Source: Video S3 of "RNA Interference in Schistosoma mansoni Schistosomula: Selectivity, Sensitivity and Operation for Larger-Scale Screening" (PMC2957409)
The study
The authors work out conditions for RNA interference in schistosomula, the young stage of the parasitic flatworm Schistosoma mansoni (Puerto Rican isolate), made by mechanically shearing the tails off cercariae. Part of this is choosing a culture medium.

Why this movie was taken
It is one of seven recordings, one per defined medium, made on day 7 of culture, before any RNAi. Here the medium is F-12 with 5% FBS, penicillin and streptomycin; 200-300 parasites per well of a 96-well plate in 200 µl, at 37°C and 5% CO2. No dsRNA is stated to have been added. It is a single-panel time-lapse taken on an inverted microscope (10x) with a colour camera. No fluorescent marker or stain is described; each small elongated body is a parasite. The frame interval and total duration are not given, and the shown frames have no clock or scale bar.

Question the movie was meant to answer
After a week in this medium, what are the shape, translucency and movement of the parasites, and how much do individuals differ?

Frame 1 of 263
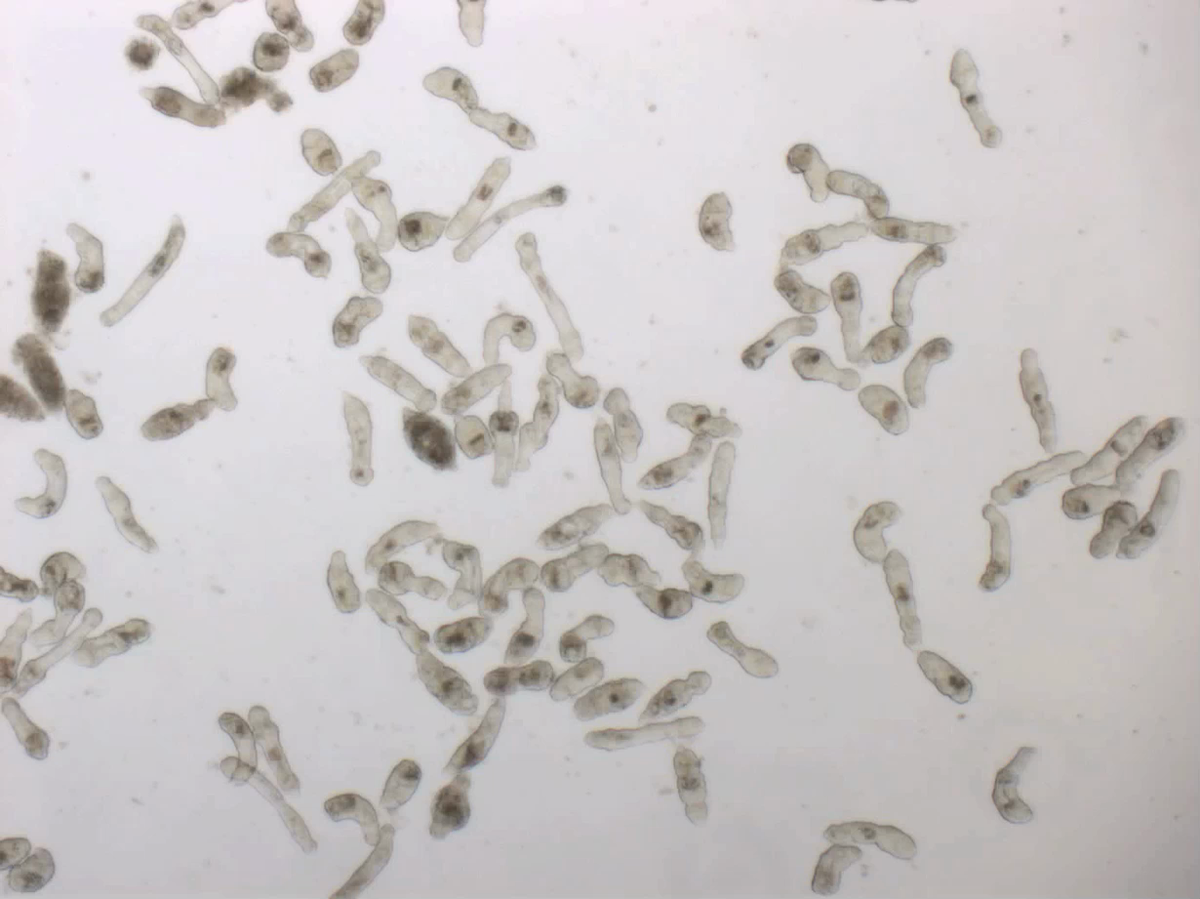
Each body here is a whole young flatworm, a week after its tail was sheared off. By this stage a schistosomulum has normally replaced its water-adapted cercarial surface with a double-membraned, syncytial tegument that takes up nutrients. Beneath it, circular muscle squeezes the body thin and long, longitudinal muscle shortens it, and the soft parenchyma passes the pressure along like a hydrostatic skeleton. In the host, such movements and the two suckers carry the larva through skin and blood vessels. The experiment asks whether F-12 with 5% serum keeps this machinery working, since RNAi phenotypes can only be read against a healthy, reasonably uniform baseline.

Most parasites look viable: their bodies are translucent and smooth-edged, with one or a few compact dark patches inside, probably gut contents or remaining gland material. The mix of slender, bent, waisted and rounded bodies fits worms caught at different phases of contraction, although lasting differences in shape could look the same in a single frame. A small minority, including three at one edge of the field and one amid the central group, are uniformly dark and granular with rough outlines, which suggests degenerating tissue and probably death. Only later frames can show which animals still move.

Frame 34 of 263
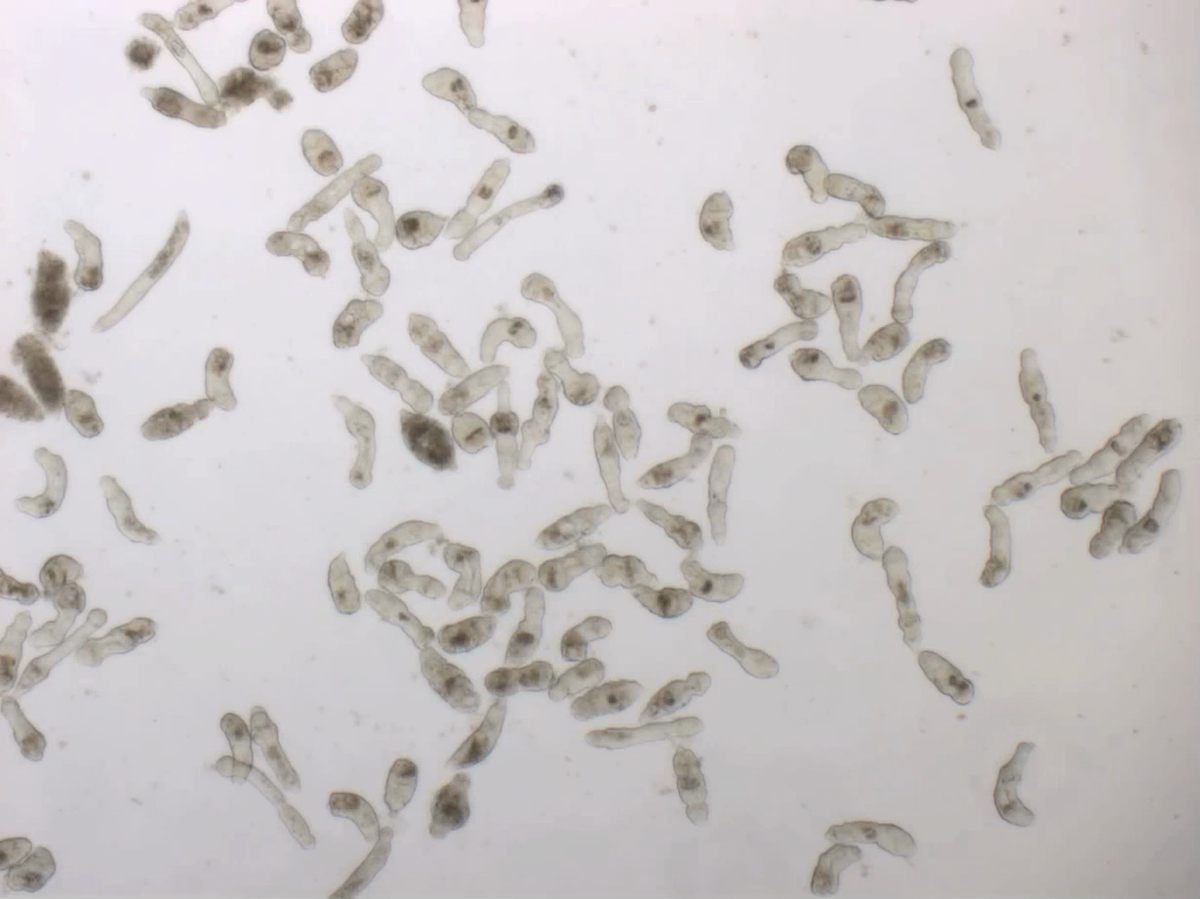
The living worms are working their body-wall muscles in place, each on its own schedule, which supports the earlier idea that much of the shape variety is contraction phase. The long worm above the central group shortens progressively and its free end broadens, as expected when longitudinal muscle contracts and nearly incompressible parenchyma is displaced sideways. Meanwhile the slender worm near the dark bodies does the opposite, becoming longer and thinner, probably through circular-muscle squeezing. A worm beside the dark central body changes from straight to sinuous, and a neighbour develops a waist, so contraction can also be confined to one side or one segment.

Movement is uneven: many translucent worms barely change, and those that flex gain little ground, perhaps because their suckers find little grip here. They may simply be between contractions. The granular dark bodies show no clear self-driven shape change, consistent with death, though this interval alone cannot prove it.

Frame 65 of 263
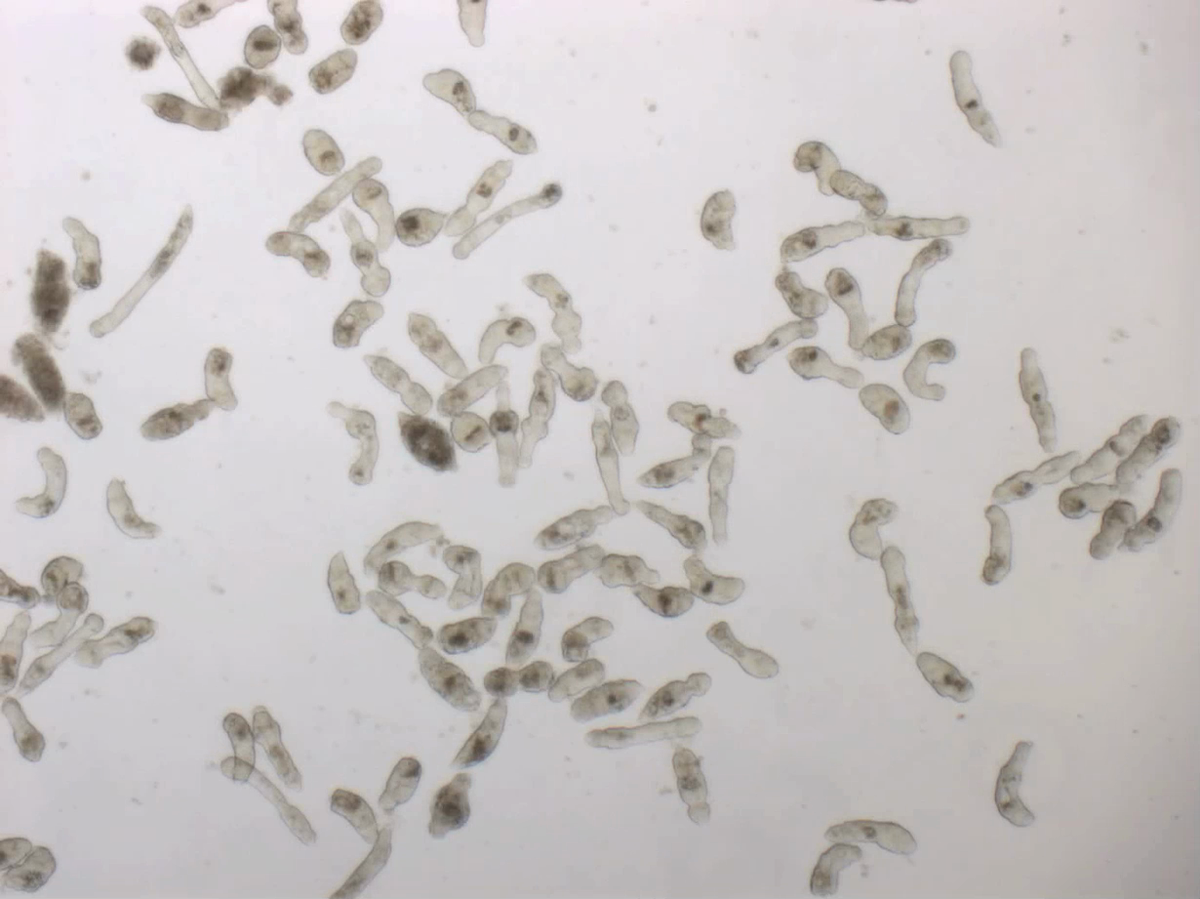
The living worms keep contracting local stretches of body wall, and some now hold a posture rather than cycling quickly. In the looser group on the opposite side from the dark bodies, a gently curved worm bends its pale end progressively into a hook and stays hooked, as expected if longitudinal muscle shortens along the inner side while the outer side yields. The worm above the central group, earlier shortening as a whole, now carries several narrowings along its length. Separate bands of circular muscle are probably squeezing fluid-filled tissue into the bulges between them.

Other worms differ in timing and direction. The slender worm near the dark bodies keeps stretching to its greatest length so far, holds it, and only then begins to thicken and round at its lower end while still extended, so its circular squeeze may be starting to relax. One worm at the top of the looser group extends its free end slightly. Nearly all remain in place, making this flexing without crawling. Many translucent worms still hardly change, and the granular bodies remain inert, strengthening the case that they are dead.

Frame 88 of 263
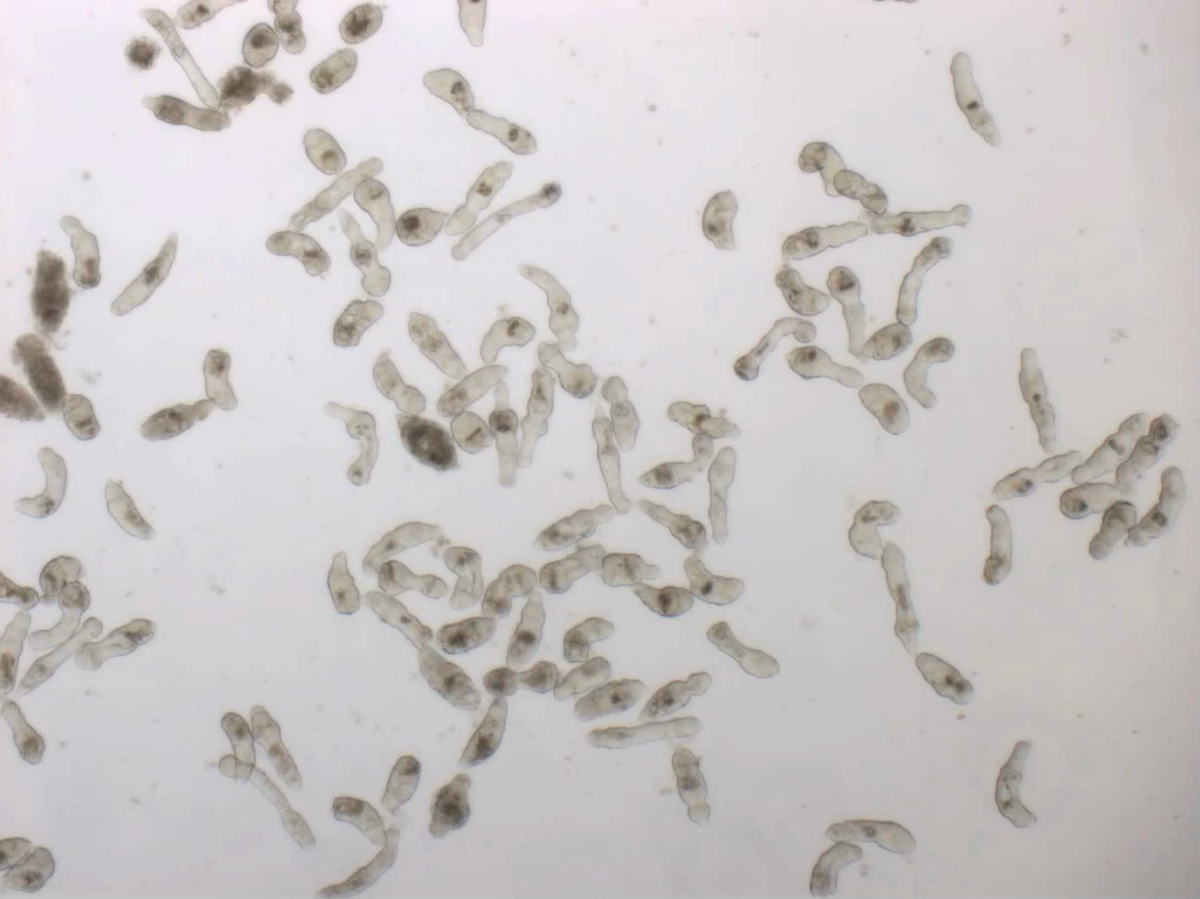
The slender worm near the dark bodies now makes the clearest full-body contraction so far: it first bows to one side, then straightens as it shortens by roughly a third into a thicker, spindle-shaped body. Longitudinal muscle probably fired on one flank before the other, while circular muscle relaxed and let the displaced parenchyma widen the body. Its internal dark patch becomes more compact and distinct, which fits soft contents being pushed together rather than new material forming.

Other postures prove reversible. The hooked worm in the looser group partly uncurls, and the worm above the central group loses most of its serial narrowings and draws its free end out into a smooth taper, so those were passing contractions rather than fixed deformities. Another worm of the looser group arches its pale midbody, and one beside the dark central body bends. Below the central group, a worm with two dark ends cinches its middle to a little over half its former width, probably a local circular squeeze. Most other translucent worms scarcely change, and the granular bodies remain inert, so activity still differs greatly between individuals.

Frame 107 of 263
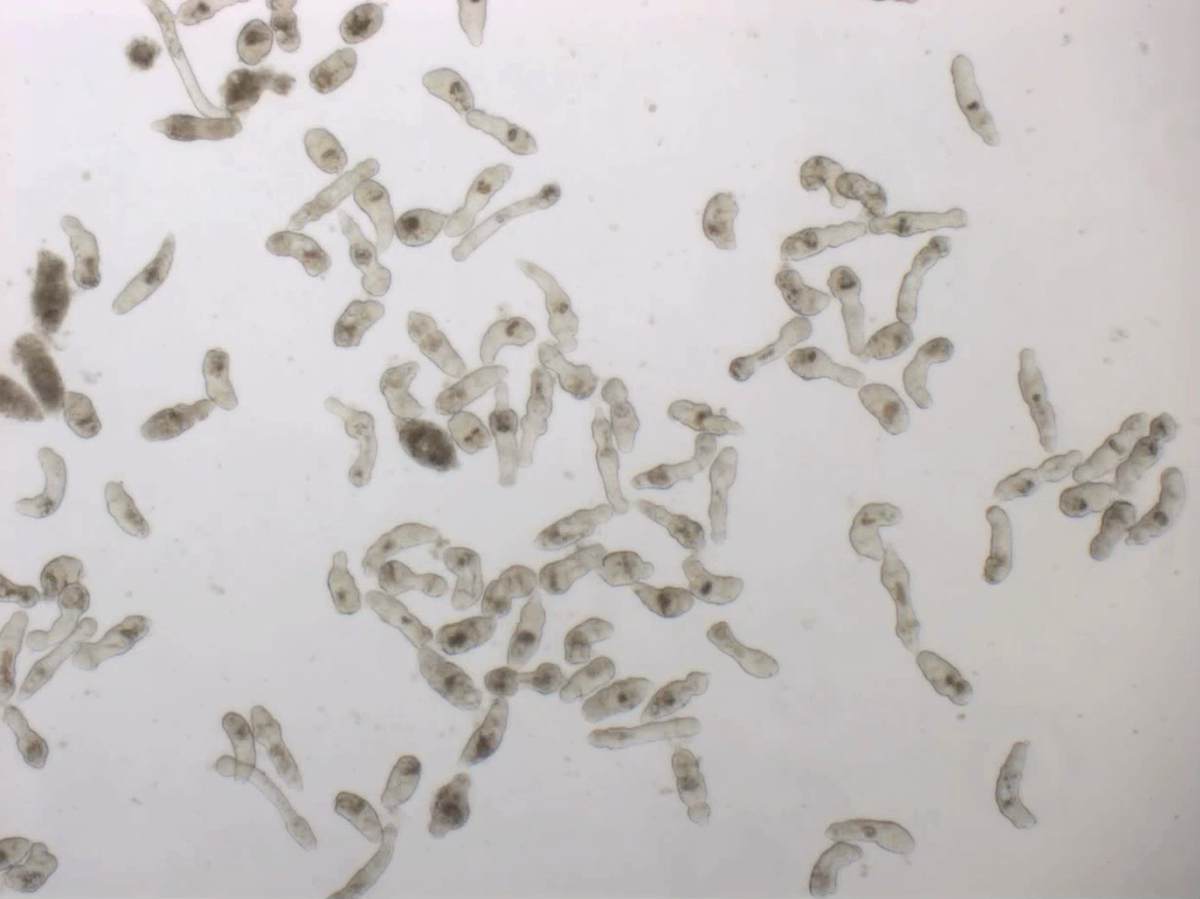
The long, thin worm in the cluster near the upper edge extends further, its shaft narrowing as its lower end reaches downward. Circular muscle is probably squeezing the body while longitudinal muscle relaxes. The darker worm touching that lower end swings to lie almost level and shifts slightly. Because it moves as its neighbour extends, it may have been pushed, so this displacement alone is weak evidence of its own activity.

Elsewhere the worms change their bends. In the looser group on the opposite side from the dark bodies, one worm uncurls its hooked end into a straight body with a narrow neck, probably as longitudinal tension on the inner flank eases. The worm beside the dark central body does the reverse, thickening and folding its upper end over. The slender worm near the dark bodies holds its shortened spindle shape, so its strong contraction has given way to a pause. Most other translucent worms barely change, and the granular bodies remain inert.

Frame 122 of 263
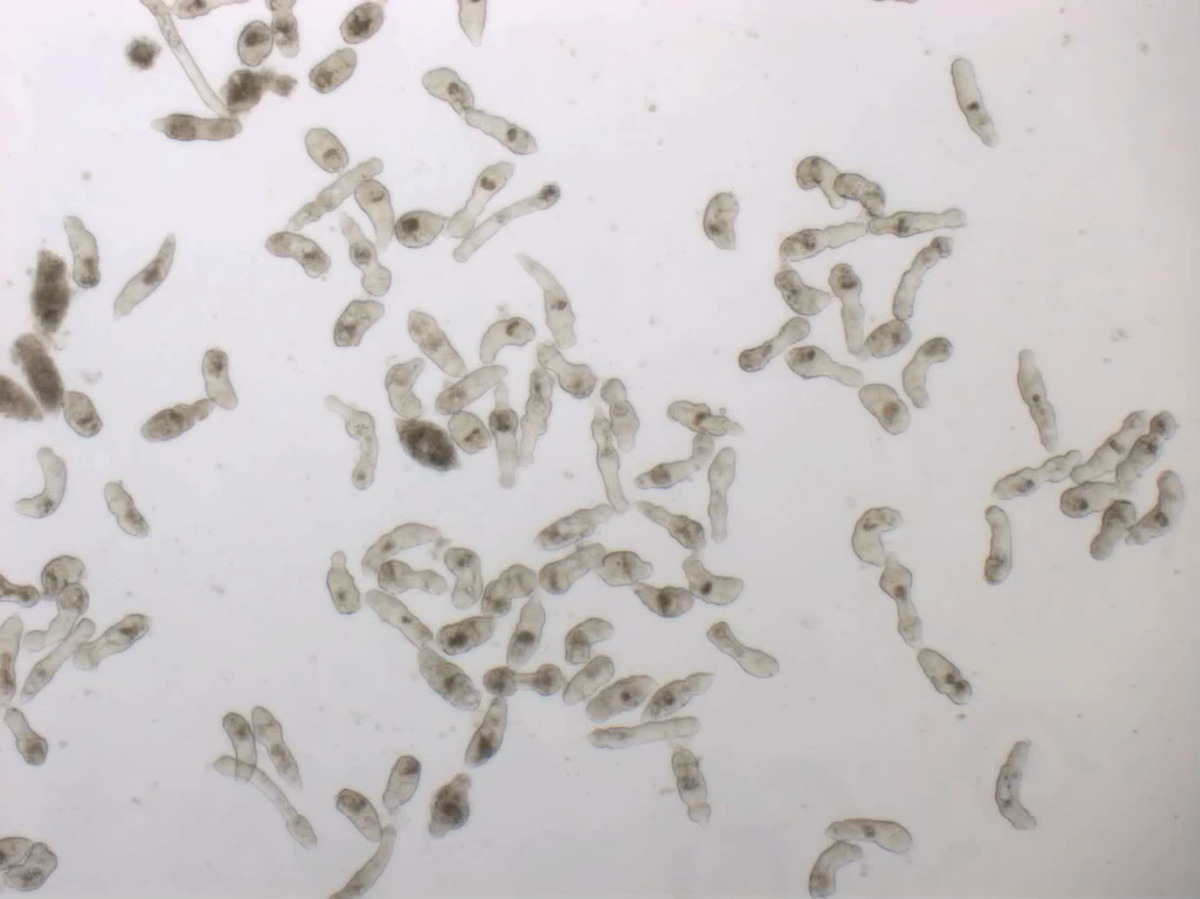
The worm in the looser group that had just straightened now reverses. It holds its extended, narrow-necked shape for most of the interval, then quickly pulls its dark, rounded end back toward the rest of the body, ending up shorter and thicker with the neck partly filled out. Longitudinal muscle probably fires while circular muscle around the neck relaxes, letting parenchyma flow back in. A slow hold followed by a fast pull suggests active contraction rather than passive recoil or drift, because its neighbours stay in place.

Below that group, the lower worm of the end-to-end pair develops a tighter waist between two bulges, probably a local circular squeeze, while the upper worm stays hooked. Near the dark central body, the folded worm shifts its bend only slightly. The darker worm near the upper edge hardly moves now, so its earlier swing remains weak evidence of its own activity. Most other translucent worms hold their postures, and the granular bodies are still inert.

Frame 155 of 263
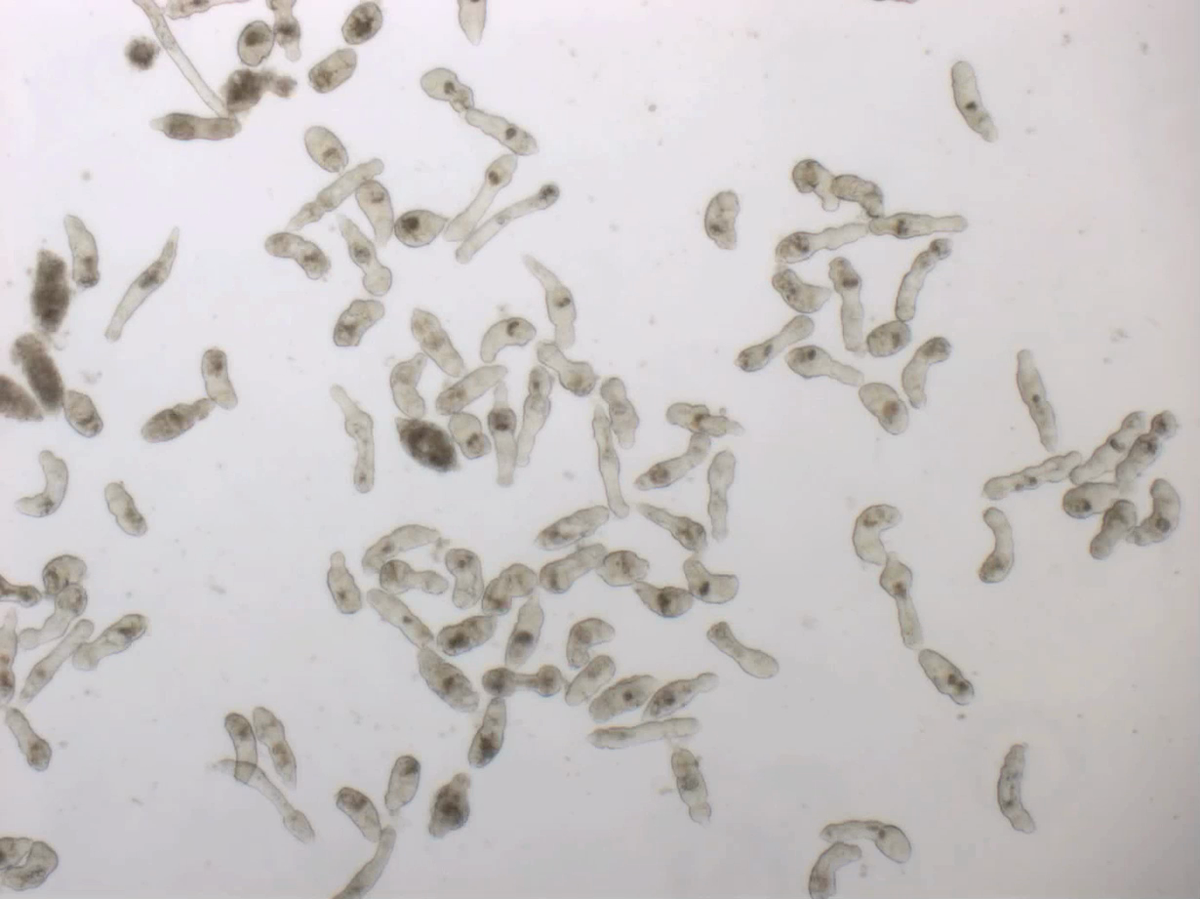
The slender worm near the dark bodies ends its pause and lengthens again, quickly and through a bowed posture, recovering most of the length it had lost. It does not keep it all: in the second half of the interval it draws back gradually, ending about midway between its contracted and fully stretched lengths. Both ends thin to tapers while the midbody around the dark patch stays wider, so circular muscle is probably squeezing hardest toward the ends as longitudinal muscle yields. A full cycle of shortening, holding and re-extending in one animal argues for working, antagonistic muscle layers rather than a terminal contracture.

Other local contractions also relax. The lower worm of the end-to-end pair loses its double bulge, its lower half becoming a smooth shaft; the folded worm beside the dark central body opens into a crescent, and the sinuous worm farther out partly straightens. Conversely, the separate upright worm to one side of that pair bends its upper end. Most other translucent worms change little, and the granular bodies remain inert, so the split between active, quiet and probably dead animals persists.

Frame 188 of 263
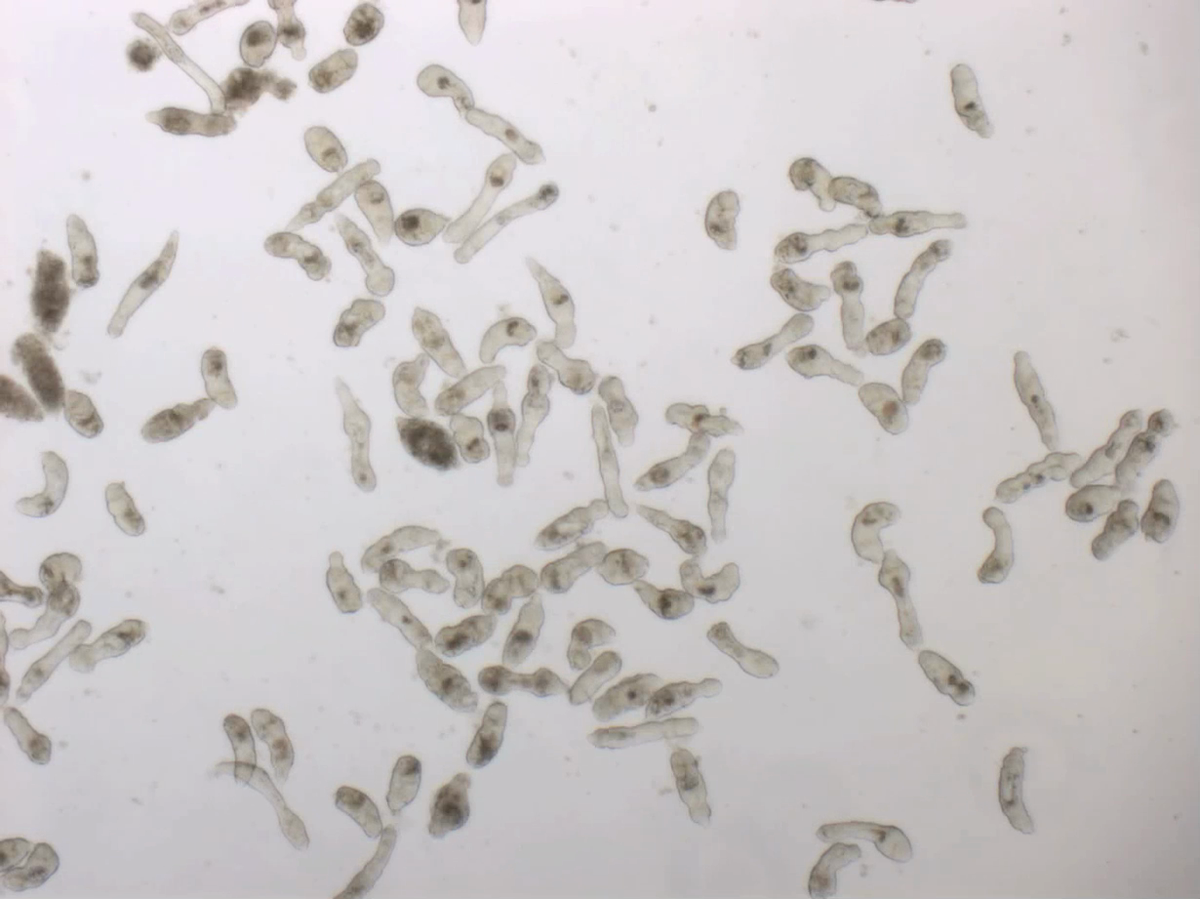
The worms continue their shorten-and-lengthen cycles, and the long, thin worm near the upper edge now reverses its earlier extension. It draws its far end back toward its neighbour and thickens, as expected if longitudinal muscle shortens it while circular muscle yields. The dark worm at its other end stays almost in place, so this pull does not drag it along.

Local squeezes behave differently from one worm to the next. The dumbbell-shaped worm below the central group keeps its tight waist almost unchanged throughout, but late on its far bulb begins to draw out into a taper, so one circular-muscle band can hold while another region extends. The sinuous worm farther out from the dark central body instead loses its kinked, bulging outline early, then holds a smooth taper. In the dense cluster farthest from the dark bodies, one worm shortens with serial narrowings and a crescent-shaped neighbour straightens into a compact oval. An isolated worm near the far upper corner also shortens slowly, then stays short.

The slender worm near the dark bodies shortens only slightly. Most others change little, and the granular bodies remain inert.

